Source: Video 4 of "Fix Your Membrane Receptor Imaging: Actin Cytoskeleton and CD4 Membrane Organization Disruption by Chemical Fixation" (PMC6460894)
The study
The authors image the same cultured cells before, during and after chemical fixation, comparing fixation protocols (buffer and temperature) to test how each treats the actin cytoskeleton, membrane proteins and cell movement.

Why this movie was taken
It is one of a set of live-fixation recordings of COS7 cells (African green monkey kidney line) with warm (37 °C) or ice-cold (4 °C) fixative, following either vesicles or lamellipodia. This one is the lamellipodia region with cold fixative. Imaging is phase contrast with white LED light, a single grey panel with no fluorescent marker; grey levels reflect optical differences, not a labelled protein. Cells start in medium at 37 °C and 5% CO2; at t = 0 min the medium is replaced with ice-cold 4% paraformaldehyde (PFA) in PEM buffer. The printed clock runs from -4.75 to 15.00 min, 80 frames, about 15 s apart. Scale bar 5 µm according to the supplement.

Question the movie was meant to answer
Does movement at lamellipodia continue after cold fixative is added, and if so for how long?

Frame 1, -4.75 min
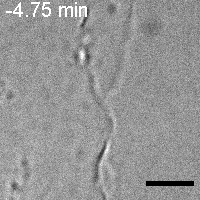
A COS7 cell spreads at its margin by pushing out a lamellipodium, a thin sheet of cytoplasm filled with branched actin. In such sheets, Arp2/3 nucleates new branches, filaments polymerise against the front membrane, and the network flows rearward while cofilin disassembles it and myosin II pulls farther back. Where the sheet fails to hold its adhesions, it lifts and folds into ruffles. All this needs ATP, free actin monomers and a temperature that supports fast turnover. Cold fixative should challenge it in two ways: chilling slows the enzymes and polymerisation, and PFA enters and crosslinks proteins. Which of the two acts first is not given.

The cell is now alive in 37 °C medium, almost five minutes before fixation. Its body probably lies on the side where small dark granules, likely vesicles or other organelles, are scattered; the opposite side is mostly featureless. A sinuous boundary of uneven contrast runs between them, strongest in its lower stretch, where the membrane is probably thicker or folded. A fainter line branches from it above, plausibly the front of a very thin lamellipodium ahead of a ruffle. The compact, phase-bright body on the upper boundary may be a fold or a vesicle. One frame cannot show which parts are protruding or retracting.

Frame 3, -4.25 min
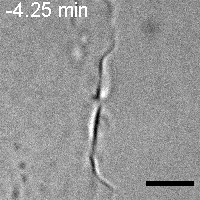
The margin is actively turning over: in the 30 s since the first frame, the cell has drawn its thin lamellipodium back and gathered it into a thicker ridge. The faint front suggested earlier retreated about 2 µm toward the cell body through the upper and middle margin, roughly 4 µm/min, and sharp contrast appeared first in the middle stretch, then spread upward. The blurred spot outside the cell stayed put, so this is not stage drift. Lower down, a side fold instead sharpened into an outward-slanting edge, so neighbouring parts of the sheet are behaving differently.

The likely cause is weak adhesion at the front: rearward actin flow and myosin pull then outpace new polymerisation, and the loosened sheet lifts into a ruffle. The contrast flips along the ridge, perhaps because the fold tilts differently from place to place. Behind it, the older inner line and the phase-bright body faded while shifting slightly inward, which favours a collapsing fold, though a vesicle leaving focus would look similar.

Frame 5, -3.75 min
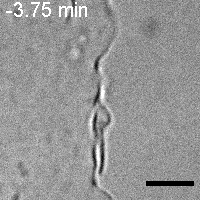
The cell seems to be rebuilding a front ahead of the ridge it had just gathered, so withdrawal is giving way to local protrusion. Along the middle margin, the faint arc outside the ridge has become a distinct second edge. It bulges about 1.5 µm beyond the ridge and runs parallel to it lower down. In the last 15 s its lower end extended roughly 2.5 µm along the margin, probably because Arp2/3-driven assembly restarted along neighbouring membrane. A folding ruffle that shows both its edges would look similar, since phase contrast does not give height.

Above, the ridge flattened almost out of sight, then a sharp edge returned nearer the cell body, so protrusion and withdrawal still alternate within seconds. The phase-bright body persists and has moved inward about 0.3 µm, which weakens my collapsing-fold reading and favours a vesicle, perhaps carried by rearward flow.

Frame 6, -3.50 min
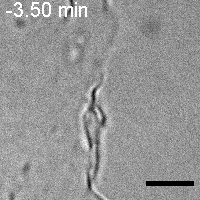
The cell is pulling this margin back again, and the paired edges now look more like a ruffle travelling rearward than a newly built front, so I withdraw the earlier claim that protrusion was taking over. In 15 s the outer edge retreated about 0.5 µm through the middle and lower margin, while the upper part of the inner ridge moved nearly 1 µm toward the cell body. The fold therefore widened as it withdrew, and a new short line inside its bulge suggests further buckling. Probably the loosened sheet is being swept back by actin flow and leaning over the cell.

Above the fold, the margin lost contrast with little change in its path, as if it flattened against the substrate. The phase-bright body barely moved, so rearward flow is probably not carrying it steadily. Two dark granules lower in the cell shifted in opposite directions, consistent with separate motor-driven transport, though one step cannot exclude random motion.

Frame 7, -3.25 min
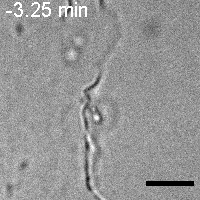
The cell carries the ruffle farther rearward and, at the same time, begins to push a new thin front out ahead of it. The inner ridge has joined into one almost continuous line down to the lower margin, and its upper kink moved about 0.8 µm toward the cell body in 15 s (roughly 3 µm/min), so the folded sheet is probably still being swept back by actin flow and myosin pull. The outer edge has largely lost contrast without following the ridge inward.

Where the fold bulged and buckled, a small phase-bright spot with a dark rim now sits. A faint arc bows outward around it, about 2 µm from the spot and 0.7 to 1.3 µm beyond where the bulge ended 15 s earlier. This is probably a very thin lamellipodium restarting by actin assembly, although part of the sheet flattening out could look the same. The spot could be a curled ruffle tip or a pocket of trapped medium; calling it a macropinosome would need evidence of closure and inward movement.

Farther up, the faint margin also advanced about 0.4 µm, so retraction remains local. The paired phase-bright bodies shifted inward together by about 0.2 to 0.3 µm, suggesting shared cytoplasmic movement.

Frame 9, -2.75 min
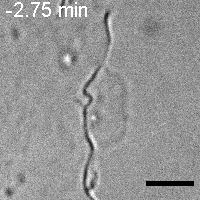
The cell is now pushing out a new thin lamellipodium ahead of its ruffled middle margin. The faint edge outside the ridge has spread into a broad arc about 8 µm long. Its front advanced roughly 1 µm in the first 15 s (about 4 µm/min), then nearly stopped while its shoulders filled out. This supports the earlier thin-sheet reading over a tilt out of focus. Arp2/3-driven assembly probably restarted there and spread sideways; the stall may reflect rising membrane tension or faster rearward flow.

Neighbouring regions do the opposite. The upper front held for 15 s, then retreated about 1 µm into a sharp ridge, while the lower outer edge collapsed into a short curl. The phase-bright spot faded without crossing the ridge, favouring a flattening ruffle tip over uptake.

Deeper inside, one dark granule moved over 1 µm and then partly back while the bright body kept drifting inward, so shared cytoplasmic movement now looks less likely.

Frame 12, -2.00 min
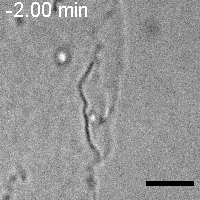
The cell now extends a thin front along the upper margin while the middle arc withdraws. The upper ridge lost contrast within 15 s as a faint edge appeared ahead of it, and this front ended about 1.4 µm farther out, averaging roughly 2 µm/min. Probably renewed actin assembly spread a flat sheet, although an unfolding ruffle could contribute.

The middle arc retreated about 1 µm, mostly in the first 15 s, when part of it buckled into a sharp fold. That fold moved inward and then slowed, while a thin edge remained or re-formed outside it, so folding need not remove the whole lamellipodium. The inner ridge straightened its kink but persisted, whereas its lowest stretch softened and broke up.

The small bright spot beside the ridge dimmed and then sharpened again almost in place, which weakens my flattening-ruffle reading; a vesicle or attached particle is also plausible. Deeper inside, the bright body became a rounder, ringed spot and drifted inward about 0.6 µm, favouring a vesicle.

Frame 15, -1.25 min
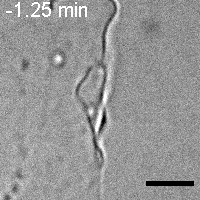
The cell has switched from extending its front to pulling it back, and the loosened sheet is piling into a thicker ruffle. The upper front first advanced slightly, by no more than 0.5 µm. It then withdrew 1.5 to 2 µm, with the far upper and lower-middle stretches retreating first and the stretch between them following 15 s later. Local speeds reached about 6 µm/min. Such separate starts suggest that adhesions gave way in patches, letting rearward actin flow and myosin pull spread the collapse sideways.

The withdrawn edge now nearly meets the persistent inner ridge below the middle margin. Contrast reverses sharply there, probably because the sheet has twisted or folded over itself. The two ridges border a spindle-shaped area, but phase contrast cannot show whether this is a closing cup. Below it, the margin advanced about 0.5 µm, so control remains local.

The small bright spot slid roughly 0.7 µm along the inner ridge, further favouring a vesicle or attached particle. This is still unfixed, warm-cell behaviour.

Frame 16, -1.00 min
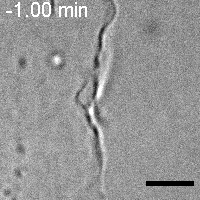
The cell keeps drawing its front back, and the retreating sheet is now merging with the older inner ridge. Through the middle margin, the dark side of the front moved about 0.7 µm toward the cell body in 15 s (roughly 3 µm/min), slower than the fastest local retraction just before. The point where front and ridge meet shifted about 3 µm up the margin, much faster than either edge moved, because two converging edges close like a zipper.

The inner ridge's kink kept its depth in the cell but slid about 0.7 µm down the margin as its upper arm faded, so the spindle-shaped area shrank both because the front came in and because the old fold flattened from above. This could resemble a closing cup, but no separate vesicle has appeared. Farther up, the ruffle widened: its inner side moved inward while a faint outer edge stayed, probably because the sheet is leaning back over the cell.

The small bright spot can no longer be separated from the arriving ridge. With a minute left before fixative, rearward flow and myosin pull probably still drive this.

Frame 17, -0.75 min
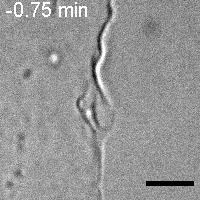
The cell has reversed its retreat at one spot, opening a new thin lobe where front and inner ridge had been closing on each other. Just below that junction, the edge now bulges about 1.5 µm outward (roughly 6 µm/min), so my earlier reading of a merger was premature. Fast actin assembly probably pushed out the lobe, although an unfolding ruffle could release membrane just as quickly. Its curved inner outline could be a fold or an open cup, and nothing shows closure.

Directly above, the cell drew in the faint outer edge by about 1 µm, and the widened ruffle became one sharp ridge. The sheet has probably folded up and thickened there, while the lower margin lost contrast as if flattening. The inner ridge persists with a more curled bend.

Deeper in the cell, one dark granule moved about 1.2 µm toward the lower margin while the bright vesicle-like body drifted inward, favouring separate transport. The cell is still in warm medium.

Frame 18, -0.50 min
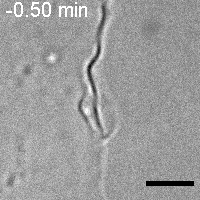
The cell goes on folding its upper front back while the new lobe below spreads and flattens. The upper ridge moved roughly 0.3 to 0.8 µm toward the cell body in 15 s (up to about 3 µm/min), and more where it met the lobe. There it now joins the lobe's inner outline in one continuous line, which favours a fold over the open cup I considered earlier. Rearward actin flow and myosin pull probably still drive this. The ridge's contrast became nearly symmetric, as if the fold now stands more upright, though a small focus shift could contribute.

Outside that line, the lobe's lower edge moved out by about 0.6 µm and its front faded, consistent with a thin sheet still extending by actin assembly. The lower margin also edged outward and lost contrast. The inner ridge smoothed its bend, and the bright spot stayed between the ridges, so no uptake is evident. Half a minute before fixative, the margin remains fully active.

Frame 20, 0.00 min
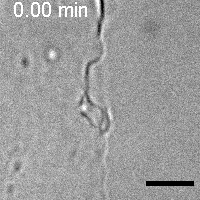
The cell reaches the moment of fixative exchange with its margin still remodelling, and with no sign of arrest. Because this frame is itself the zero point, the cold PFA has probably had little or no time to act, so I read these changes as warm-cell behaviour.

The lobe I took to be extending reversed: its outer edge withdrew about 1 µm in the first 15 s (roughly 4 µm/min), gained contrast, then almost stopped. It now encloses a narrow loop with the older inner outline, probably a folded sheet; a closing cup is possible, but no vesicle has separated. Just above, the ridge moved inward by up to 0.9 µm and met the upper end of the inner ridge. Higher still, a stretch flattened and advanced about 0.6 µm, presumably through local actin assembly.

The inner ridge has opened a gap where the small bright spot now sits. Dark granules deeper inside moved over 1 µm in the last 15 s, so transport probably also continues.

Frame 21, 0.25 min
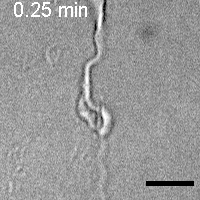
The cell keeps the same folded margin through the first 15 s of cold PFA, but this interval cannot yet show directly whether movement has stopped. Contrast has reversed along the ridges and the granules have almost vanished, most likely because the cold medium exchange shifted focus, so neither the brighter ridges nor the missing granules means that the cell thickened or lost vesicles.

The kinked ridge holds nearly its earlier path, and the lobe and inner ridge still enclose the same spaces, so the sheet has neither collapsed nor unfolded. The stretch above the kink and the thin lower margin seem to lie up to 0.5 µm nearer the cell body, but an edge whose contrast has reversed is being read from its other side, so I would not count this as retraction. The blurred spot outside the cell jumped by a similar distance; it probably lies out of the cell's plane and is a poor position reference here.

Chilling should slow actin assembly and myosin, but PFA can be this fast without cold: in the companion recording of lamellipodia fixed at 37 °C, the edges had stopped within the same 15 s. The gap in the inner ridge now looks bridged, although defocus could produce this too.

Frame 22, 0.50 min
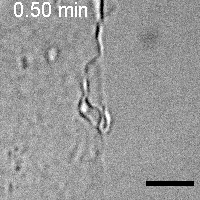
The cell's organelles have stayed where they were when fixative was added. The dark granules and the bright vesicle-like body are visible again 30 s into cold PFA, within about 0.1 µm of their positions at 0.00 min, whereas one of these granules moved about 1.1 µm in the last 15 s before exchange. Their disappearance was therefore optical, and transport has probably stopped.

The margin points the same way. Between the kink and the lobe, a faint straight edge runs about 1.7 µm ahead of the ridge. It was already faintly present at 0.00 min within about 0.1 µm of the same path, so it is an existing thin front and not protrusion under fixative. The ridge itself breaks into bright and dark pieces, and some edges seem shifted by a few tenths of a micrometre, but focus still differs from that at exchange, so I do not read this as remodelling.

The lobe looks narrower with little change in its outer position, and the inner ridge appears bridged around the small bright spot. Both could also be optical, and neither shows uptake. PFA crosslinking, chilling or both could hold the granules; the movie cannot separate them.

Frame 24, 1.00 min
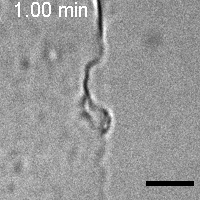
The cell is arrested, and it has kept the shape it had when fixative was added. At 0.75 min the view settles close to that at 0.00 min, and the kink, the ridge below it, the lobe, the inner ridge, the thin lower margin and the granules all lie within about 0.1 µm of where they were; they hold those positions at 1.00 min. In the last 15 s before exchange, edges had moved about 0.1 to 0.8 µm and one granule about 1.1 µm. Net movement under cold PFA is therefore no more than about 0.1 µm, and the stop probably came within seconds, although a brief movement out and back during the blurred half-minute cannot be excluded.

Fast crosslinking, chilling or both could do this. In the companion recordings at 37 °C, lamellipodia and vesicles stop within the same first 15 s, so cold is not needed to explain the speed.

The lobe's inner space narrows to a small bright pocket, the faint edge ahead of the ridge weakens, and the inner ridge shows a break beside the bright spot. These accompany a softening of every edge, so they probably reflect focus and not folds settling or opening.

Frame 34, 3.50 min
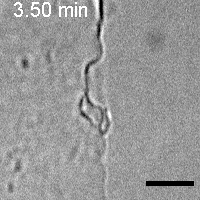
The cell's margin stays arrested while one of its organelles changes. From 1.00 to 3.50 min in PFA, the kink, the ridge and the lobe's outer edge keep their paths to within about 0.2 µm, no part protrudes, retracts or unfolds, and the dark granules stay in place.

The bright vesicle-like body, still distinct at 2.25 min, lost most of its remaining phase-bright contrast within 15 s and was nearly gone by 2.75 min. The ridges and the neighbouring dark granule kept the same appearance over that half-minute, so a general focus change does not explain it. Probably this fluid-filled vesicle emptied, collapsed or became leaky, so that its content matched the cytoplasm; moving out of focus by itself is an alternative. In other cultured cells, vacuoles, organelle movement and endocytosis have been seen during PFA fixation (PMC5753035), so a still margin does not mean that every membrane compartment is fixed.

The later sharpening of every edge, between 2.75 and 3.00 min, is a focus step. It shows the lobe as a narrow fold with two separate layers and the inner ridge as continuous around the bright spot, with the thin edge nearly 2 µm ahead of the ridge still in place.

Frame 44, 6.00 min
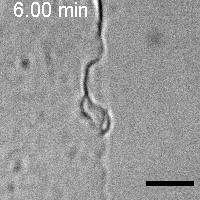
The cell shows no resolvable movement of its margin between 3.50 and 6.00 min in PFA. The kink, the ridge and both layers of the lobe keep their positions to within about 0.2 µm, and the dark granules stay where they were. Before fixative, comparable edges moved that far within seconds, so neither actin-driven protrusion nor myosin-driven retraction has resumed. This is what a crosslinked network should do. Persistent chilling remains an alternative, because the movie gives no dish temperature.

The ridges sharpen slowly until about 4.50 min, then soften and broaden within 30 s, while the thin edge ahead of them and the inner ridge's lower end dim. This is a focus drift and reset, not thinning of the sheet. After the reset the ridges look as they did at 0.75 min, yet the bright vesicle-like body has not come back, which supports a real loss of its contrast.

I see no blebs, detachment or shrinkage, so at this resolution the folded lamellipodium is preserved in its arrested shape. Stillness here does not prove that every molecule is fixed: in other cells, some membrane receptors stay mobile after PFA alone (PMC5051640), which phase contrast cannot detect.

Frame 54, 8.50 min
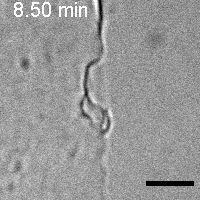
The cell stays arrested from 6.00 to 8.50 min in PFA: the kink, the ridge, both layers of the lobe and the dark granules all hold position to within about 0.05 µm. Neither protrusion nor myosin-driven retraction has restarted. The longer this lasts, the better it fits a crosslinked network, because a sheet that was merely chilled would probably recover some motion if the dish is rewarming, although its temperature is unknown.

The lower end of the inner ridge and the thin edge ahead of the main ridge keep the same places and essentially the same contrast, which argues against the fixed sheet dissolving. The folds also keep their separate layers and open spaces, with no sign of swelling, blebbing or collapse. The bright vesicle-like body that faded earlier does not reappear. At this resolution, the cell therefore preserves the folded shape it had when movement stopped, but phase contrast cannot show whether the actin filaments inside are equally intact.

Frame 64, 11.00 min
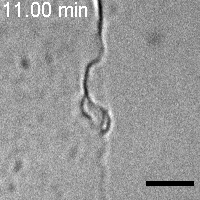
The cell remains arrested from 8.50 to 11.00 min in PFA, with no resolvable protrusion, retraction or organelle transport. The kink, the main ridge, both layers of the lobe and the dark granules keep their positions to within about 0.05 µm, and the folds still enclose the same spaces. The inner ridge's lower end and the thin lower margin keep their contrast too, so nothing indicates that the sheet is dissolving.

The margin has now held one shape for the eleven minutes since fixative was added, so the arrest was lasting and not one of the brief pauses this cell made before fixative. Crosslinking probably accounts for its persistence, and it may account for the initial stop as well, because the companion cells fixed at 37 °C stopped just as fast. Without a cold-medium control or a washout, the movie cannot say how much cooling added.

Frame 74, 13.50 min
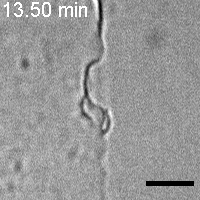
The cell stays arrested from 11.00 to 13.50 min in PFA. The kink, the main ridge, both layers of the lobe and the dark granules hold their positions to within about 0.05 µm. The slit inside the lobe looks slightly longer and more even, but it varies as much between neighbouring moments, so I read this as focus or noise rather than the fold opening.

In the living cell, a raised fold like this changed shape within 15 to 30 s as actin flow, myosin pull and membrane tension shifted. Here it neither relaxes nor flattens, so the sheet is probably held by a crosslinked protein network, not just left without motor activity. For the movie's question, the margin still has, to about 0.1 µm, the shape it had at 0.00 min, so visible lamellipodial movement ended at about the time cold PFA arrived and has not returned. Only a brief movement out and back during the blurred first half-minute could have been missed.

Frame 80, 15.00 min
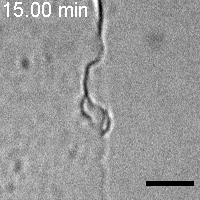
The cell stays arrested to the end of the recording: from 13.50 to 15.00 min in PFA, the kink, the main ridge, both layers of the lobe and the dark granules hold their positions to within about 0.05 µm. A faint dark smear where the bright vesicle-like body had been and the thin lower margin vary slightly in contrast without moving, which fits focus or noise rather than renewed transport or protrusion.

The fixed sheet therefore keeps the folds it had when the medium was exchanged, with no late blebbing, shrinkage or detachment. PFA crosslinking probably locked the network before the ruffle could relax. Chilling may have helped, but it is not needed to explain the speed, because the companion 37 °C recordings arrest within the same 15 s. The loss of the bright body shows that a preserved outline does not guarantee preserved vesicles. Nor does it establish that single filaments or membrane proteins are equally well held, which would need labelled actin or proteins.

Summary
This COS7 cell edge is a lamellipodium, a thin sheet in which Arp2/3-driven actin assembly presumably pushes the membrane outward while rearward flow and myosin pull draw it back. From -4.75 to 0 min in warm medium, neighbouring stretches switched between extension and withdrawal within 15 to 30 s, at roughly 2 to 6 µm/min. The withdrawing sheet gathered into ridges (-4.25, -1.25 min), and thin fronts spread ahead of them (-3.25 to -2.75, -2.00 min). Granules moved independently inside. At fixative exchange, the edge held a kinked ridge, a narrow folded lobe and a faint thin front. Focus shifts blurred the first half-minute in cold PFA, but at 0.75 min edges and granules lay within about 0.1 µm of their 0.00 min positions, and the same folds persisted to 15.00 min without blebbing or detachment. One phase-bright, vesicle-like body lost its contrast between 2.25 and 2.75 min and did not return. PFA crosslinking probably caused the lasting arrest; cooling may have helped, but the movie shows only the combined result.

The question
Lamellipodial movement does not visibly continue after cold fixative is added. The frames up to 0 min show active remodelling, with edges moving up to about 0.8 µm and one granule about 1.1 µm in the last 15 s. By 0.50 min the granules, and by 0.75 min all main edges, match the 0.00 min frame to about 0.1 µm, and they still do at 15.00 min apart from focus changes. The stop therefore most likely fell within the first 15 s, although a brief movement out and back at 0.25 to 0.50 min could be hidden by defocus. The companion recordings, vesicles in cold PFA and both regions at 37 °C, show the same lack of later movement; the two warm ones are still from 0.25 min. At 15 s sampling I see no slower arrest in the cold. There is no cold-medium control, so chilling and crosslinking cannot be separated here.

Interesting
1. Neighbouring margin patches reversed independently, with retractions starting about 15 s apart (-1.25 min). Adhesions may release patch by patch. The pattern is clear, the cause a guess; paxillin and actin imaged together, with myosin or Arp2/3 inhibition, would test it.

2. A phase-bright body drifted inward about 3 µm between -4.75 and -0.50 min, averaging 0.7 µm/min, slower than edge retraction. It stopped with the margin, then faded under PFA at 2.25 to 2.75 min while its surroundings kept the same appearance. It could be a macropinosome or another fluid-filled vesicle that emptied, collapsed or leaked; moving out of focus alone is the main alternative. The drift and fading are fairly certain, identity and mechanism are not. Fluorescent dextran with a membrane marker, imaged in depth through fixation, would help.

3. The lobe kept its separate layers for 15 min in PFA, neither relaxing nor closing. Crosslinked cortex may hold the fold against membrane tension. Persistence is clear, the mechanism only probable; compare cold medium alone, rewarming, fixative washout and three-dimensional imaging with labelled actin.

